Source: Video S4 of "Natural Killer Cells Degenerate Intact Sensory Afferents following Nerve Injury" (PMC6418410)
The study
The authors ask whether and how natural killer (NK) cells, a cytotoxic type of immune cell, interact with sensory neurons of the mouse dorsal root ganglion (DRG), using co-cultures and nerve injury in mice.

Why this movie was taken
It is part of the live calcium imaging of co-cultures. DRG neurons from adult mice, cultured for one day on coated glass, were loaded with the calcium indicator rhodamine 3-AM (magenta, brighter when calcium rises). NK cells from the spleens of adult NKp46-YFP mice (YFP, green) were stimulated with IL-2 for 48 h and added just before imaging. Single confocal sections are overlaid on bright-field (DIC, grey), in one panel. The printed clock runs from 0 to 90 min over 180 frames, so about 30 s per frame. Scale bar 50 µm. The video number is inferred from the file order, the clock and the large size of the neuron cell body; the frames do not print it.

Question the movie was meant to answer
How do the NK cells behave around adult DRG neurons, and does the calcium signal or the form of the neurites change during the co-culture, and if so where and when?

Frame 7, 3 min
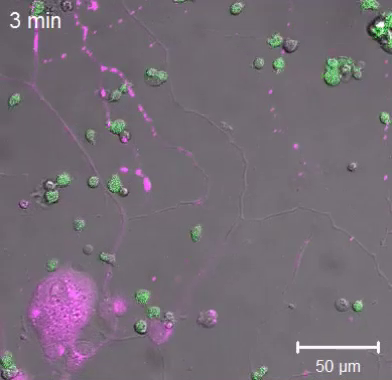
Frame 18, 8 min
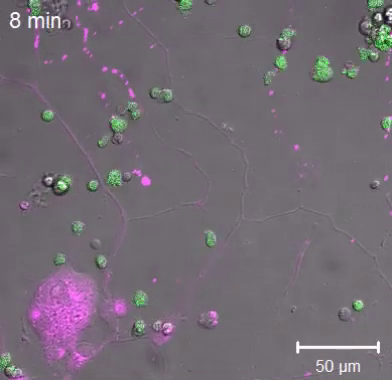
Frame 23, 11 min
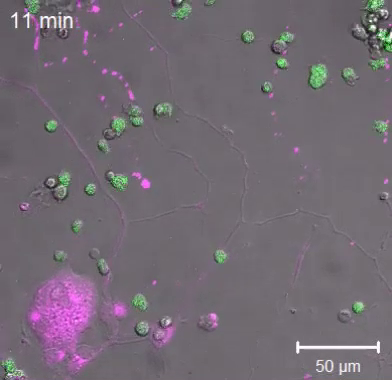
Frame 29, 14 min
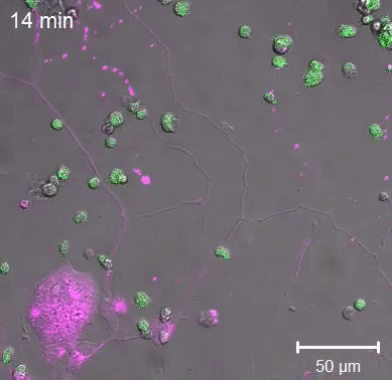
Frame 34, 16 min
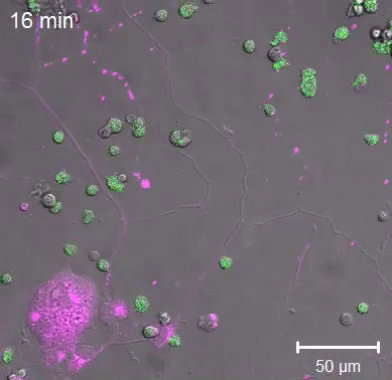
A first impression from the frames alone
Three calcium episodes reach progressively closer to the soma along one branch. Seen: the early episode leaves the outer beads loaded, the one at 34-39 min starts at the bend about 45 µm past them and dims again near the main neurite, and the one at about 61 min fills the last stretch and the main neurite. Between episodes part of the branch clears. Inference: a stepwise dying-back in which each round weakens pumping or the cytoskeleton in the next segment. Repeated external hits could also do it. Established: calcium rise precedes fragmentation in injured axons, but recurrent, advancing episodes with partial recovery are less expected than one terminal wave.

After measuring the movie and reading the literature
Three calcium surges hit one nerve branch
One thin sensory-neuron branch lit up with calcium three times in an hour, each time reaching nearer the cell body, but the last and largest surge began where a killer cell sat and filled both sides of it, so it does not look like damage creeping inward by itself; the cause of the series is untested.

What cannot be tested comes first. No NK-free calcium movie is supplied and no second branch shows this sequence, so the cause of the series stays open. Everything below concerns one branch and three episodes.

A branch of an adult sensory neuron was said to have three calcium episodes, each nearer the cell body, as if dying back in steps. The episodes are real. A drift-corrected kymograph along the 200 µm branch shows rises at 1-2, 34 and 61 min (frames 4-5, 69, 122), with dimming of the links between them. Reach moves inward: to about 100-120 µm, then 160 µm, then the inner branch and the main neurite. Soma, background and another bead chain stay flat at each onset. Loss of the branch follows: a distal link goes after the second episode, and the middle retracts after the third.

Three details speak against the reading. The second episode did not begin at the bend; it began at the distal end and in some beads, and reached the bend about four minutes later. The first was not on this branch alone; the main neurite and a short chain lit up together with it, and the main neurite largely recovered. The third was not an advancing front: an NK cell settled on the branch just before the bend at frame 113, and at frame 122 calcium rose within one 30-second step on both sides of it and into a side branch; the branch then retracted both ways.

Are NK hits the cause? A cell was on the branch at 2 of 3 onsets, but cells lie there in 50-69% of frames, so this count is what chance gives. The place of onset is more telling: in episodes 1 and 3 it lies about 5 µm from a cell, a nearness seen in 2% of frames, though frames are not independent. Episode 2 had no cell in view, and about four of six contact spells brought no rise. I favour separate local hits at about 55%, and hold firmly only that episode 3 began at the contact (about 80%, one event).

In the embryonic calcium movie 0 of 6 traced neurites show a stepwise advance.

The paper says adult calcium events occasionally led to fragmentation, and Figure 1C shows this very branch with the NK cell arrowed: the third episode is published. The earlier two are not described in what I read. Additive, recoverable calcium hits are known for T cells on tumour cells, and an inward calcium wave after complement attack on motor nerve endings. This is one example of a known kind; priming of a branch by early episodes is an idea, not a result.

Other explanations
1. Stepwise autonomous dying-back (the reader's). For: order of reach and of loss in 3 of 3 episodes; episode 2 moves inward from the distal end with no visible contact. Against: episode 3 is two-sided within 30 s about a contacting cell; episode 1 also hit the main neurite, which did not die back in view; 3 events fall in one order with 1 in 6 chance; 0 of 6 embryonic neurites advance. About 15%.
2. Mixed or additive: hits make the branch vulnerable so a later hit spreads further. For: earlier contacts did little, the last severed it; beads at 111-121 µm stayed loaded after episode 2. Against: one branch, contact strength unknown. About 15%.
3. Sources out of view (above the top edge, where an NK aggregate lies) for episodes 1 and 2, so that only episode 3 belongs to a contact in view. For: both lit the top edge early; episode 1 lit several processes. Not testable here. About 15%; overlaps with separate hits.
4. Caliber and display effect: thick beads cross the visible threshold before thin links, so reach is exaggerated. It weakens exact distances but cannot make the 61 min event. A contributor.
5. Focus, drift, bleaching, frame repeats: rejected.

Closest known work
Nearest: PMC6418410 (the source; passages and figures opened). Same movie; reports NK contact, calcium rise and fragmentation and shows episode 3. Left as new: only the two earlier episodes and the partial recovery on the same branch (n = 1).
PMC8410835 (opened at passages): cytotoxic T cells deliver serial sublethal hits, seen as brief perforin-dependent calcium events starting at the contact and mostly survived; damage adds up if hits fall within about 50 min. Same: repeated, recoverable events, here 33 and 27 min apart. Differs: T cells on tumour cells, not neurites.
PMC7614209 (opened at passages): complement attack at motor nerve terminals causes a retrograde calcium wave with some recovery and calpain-dependent damage beyond the pores. Same: immune attack, inward calcium spread (like episode 2). Differs: complement, one wave.
PMC12853809 (opened at passages): distal human sensory axons fragment with IL-2-primed NK cells; endpoint measures in the passages read.
PMC8973397 (opened at passages): calcium entry before fragmentation after axotomy; no advancing repeats in the passages read.
PMC10947354 (search snippet only): nanoruptures and secondary axon degeneration.

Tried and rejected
Whole-frame jump search: only f4-5, 69-77 and 122 give large neurite-wide rises on this branch; later hits are retracting fragments. Episode 2 starting at the bend: rejected. NK contact as trigger of episode 2 on the imaged stretch: none at f69 or f77. 'A cell was there at onset' as proof of NK cause: rejected as a count, chance 0.50-0.77. Drift, background, soma and saturation: clean. Six embryonic neurites: events found, no advance. Cells are scored by DIC/green texture, so a thin or out-of-focus contact could be missed; contact runs change with the threshold. The free-end tracker misread f134 and f138 (it caught the left-behind bead); dropped.

